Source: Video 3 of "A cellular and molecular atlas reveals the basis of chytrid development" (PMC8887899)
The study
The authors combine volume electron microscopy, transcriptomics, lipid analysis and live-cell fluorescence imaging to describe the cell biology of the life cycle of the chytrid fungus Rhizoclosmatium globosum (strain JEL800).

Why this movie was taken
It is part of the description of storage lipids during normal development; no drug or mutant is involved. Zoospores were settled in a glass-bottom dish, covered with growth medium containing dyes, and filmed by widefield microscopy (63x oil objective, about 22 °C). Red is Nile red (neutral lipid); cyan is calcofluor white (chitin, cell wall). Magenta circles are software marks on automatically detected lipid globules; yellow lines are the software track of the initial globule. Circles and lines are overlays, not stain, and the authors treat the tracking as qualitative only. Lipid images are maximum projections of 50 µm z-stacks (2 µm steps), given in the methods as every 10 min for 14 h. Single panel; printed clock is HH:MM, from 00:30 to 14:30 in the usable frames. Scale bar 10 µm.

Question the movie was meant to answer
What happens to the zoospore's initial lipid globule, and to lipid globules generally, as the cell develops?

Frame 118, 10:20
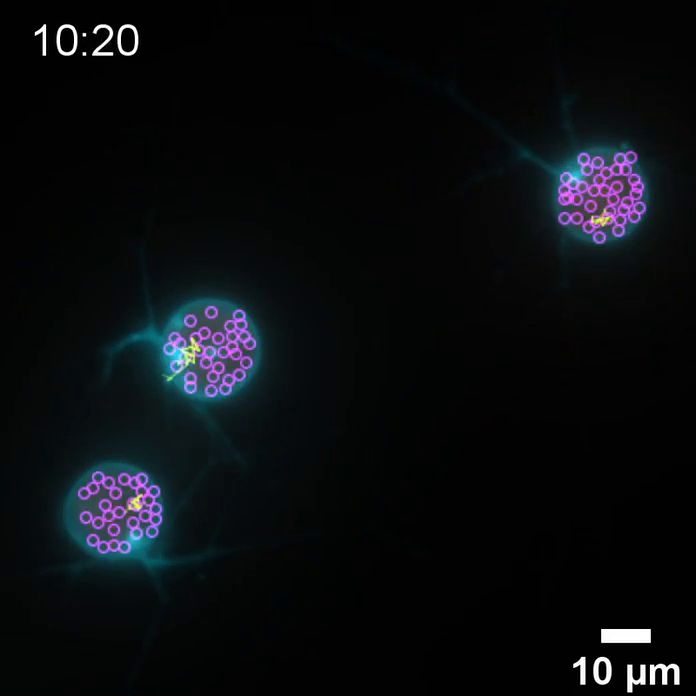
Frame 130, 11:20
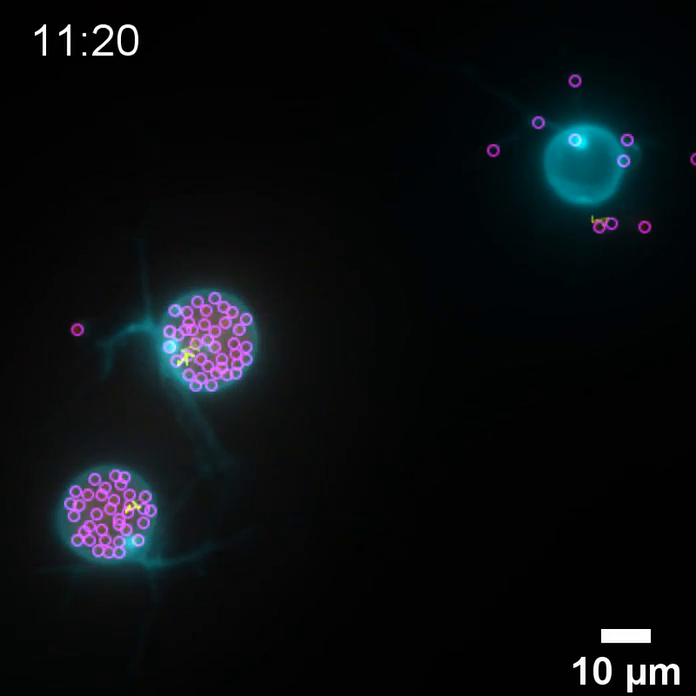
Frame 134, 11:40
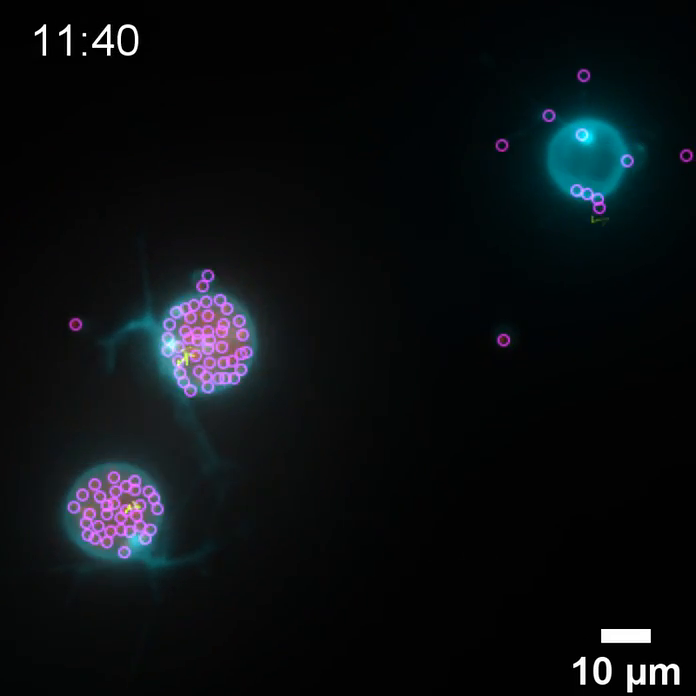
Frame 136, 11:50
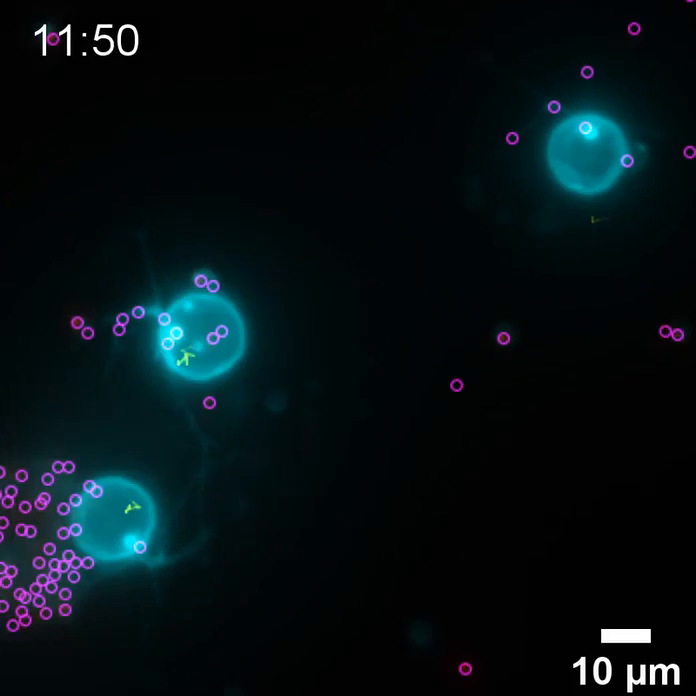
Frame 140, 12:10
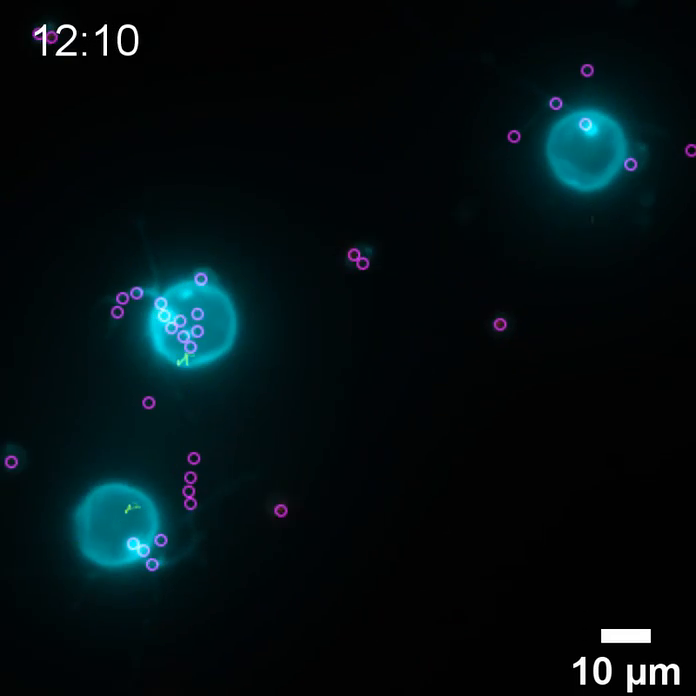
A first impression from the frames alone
Steep diffuse Nile red surge before discharge could reflect cleavage membranes as well as lipid. Seen: diffuse Nile red in the farthest sporangium climbs to 10:50, just before emptying; the middle rises steeply at 11:20–11:40 and the lowest less, just before theirs. Globule counts change much less and size is static. Established: Nile red can also stain membranes, though it favours neutral lipid, and sporangium cleavage makes much new plasma membrane around zoospores. Inference: the late surge may partly mark cleavage or lipid repackaging, providing a live clock for an otherwise invisible step. The earlier reading emphasised lipid synthesis.

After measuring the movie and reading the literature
Late lipid-dye rise before spore release, already plotted
Three chytrid cells kept getting brighter in a lipid dye after they had stopped growing and until they released spores, a rise the paper already plots; it was clearly concentrated at fat droplets in only one of the three, and nothing here shows that it marks the membranes that cut the cell into spores.

The deciding tests, spectral Nile red and a membrane marker in the same cells, cannot be run on this movie, so the cause of the rise is untested.

As a chytrid sporangium ripens it stops growing, cuts its cytoplasm into zoospores and discharges them. The first reader saw diffuse Nile red climb before discharge and suggested that new cleavage membranes might contribute.

A late rise is seen in 3 of 3 sporangia, with only two independent discharge times. Halo light outside the cells rose 85% in the middle and 83% in the lowest between 10:50 and 11:40, so 'the lowest less' holds only in absolute units. The far cell gained 23% in its last 40 minutes, so a steep final rise is seen in 2 of 3. About half of the far cell's rise since 10:00 came in one step shared by all three cells, with calcofluor falling at the same moment, which looks like focus or illumination. One settled dot was steady from 11:20 to 11:50, so gain does not explain the rise then; no control covers 10:50 to 11:20.

Where the light sits differs between cells. Relative to nearby haze, ring centres brightened clearly in the lowest cell (+45, 28 to 58). In the middle cell this is resolved only from 11:00, and in the far cell it is unresolved from 10:10. The far cell's haze rose as much as its ring centres, and the lowest cell's haze rose in the same proportion as its ring centres. These measurements count against a purely droplet-based rise. Circles and colour bleed limit them all.

The source paper gives better evidence. In a mature zoosporangium, Nile red forms dots while FM1-43 draws the honeycomb. In populations, Nile red rises after area has levelled, whereas FM1-43 is almost flat and falls by sporulation. Both speak against cleavage membrane as the main source. On the other side, developing zoospores hold more endomembrane than free ones, the long excitation favours polar lipid, and the authors invoke polar phospholipids. I infer lipid accumulation or packaging as most likely (65%), with a material membrane share at 18%.

The rise is already stated in the text and plotted in Fig 4E. What is left is an alignment of three cells to discharge, and they disagree. FM4-64 has already timed cleavage stage by stage in Spizellomyces. I found no Nile red cleavage clock in print, and this movie does not establish one.

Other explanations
1. Cleavage or other internal membrane carries a material share, about 18%. For: far's haze rises as much as its ring centres; enlarged endomembrane in developing zoospores; the live channel, listed as 575 nm excitation and 575-615 nm emission, is on the side that favours polar lipid (PMC4364489); the authors invoke polar phospholipids. Against: no Nile red honeycomb in Fig 6A; FM1-43 shows no late surge in Fig 5A; low's rise is concentrated at globules; chytrid cellularization membrane is built from vesicle traffic (PMC11974727), so membrane may be relocated rather than added (inference).

2. Focus, illumination or scaling as sole cause, about 12%. For: shared 10:00-10:10 step with opposite calcofluor change, and no control for 10:50-11:20, when mid and low rise together. Against: settled dot stable at 11:20-11:50 while both halos rise, n = 1 dot.

3. Dye redistribution after the first discharge or a more permeable wall or plug, about 5%. For: mid and low rise after far empties. Against: far rose before its own discharge.

4. Neorhodopsin fluorescence, below 1%: far-red/near-infrared by abstract, outside the listed band.

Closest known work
PMC8887899 (opened, source) is nearest: same dye and late population rise; no alignment of single cells to discharge.

PMC11974727 (opened, passages): FM4-64 times chytrid cellularization in five live stages in Spizellomyces; same biological step with a membrane marker, different genus, no Nile red in passages read. So cleavage is not otherwise invisible.

PMC4364489 (opened, passages): review of Nile red, neutral or polar according to wavelengths; algae.

PMC7213984 (abstract only): Spizellomyces division and cellularization live. PMC12539952 (abstract only): Nile red labels droplets and membranes in Candida. PMC12264004, PMC7655827 (abstracts only): neorhodopsin in R. globosum.

What is left as new: only the alignment of three single cells to discharge, which is inconsistent between them.

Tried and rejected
My first draft said the rise comes mainly from droplets. A paired test bears this out clearly in 1 of 3 cells, so the claim is narrowed. Ring detections in checks used a wrong template and are discarded; a check uses a verified empty ring. Sector halos in a check included cell pixels and were replaced. Tight-mask percentiles in a check are inflated by crowded circles. Honeycomb texture in red could not be judged under overlays and projection. Coalescence could not be tested, as ring counts are incomplete. Six searches for a Nile red cleavage clock in chytrids found none (13, 14, 23, 24, 30, 35); search 25 covered dye spectra.

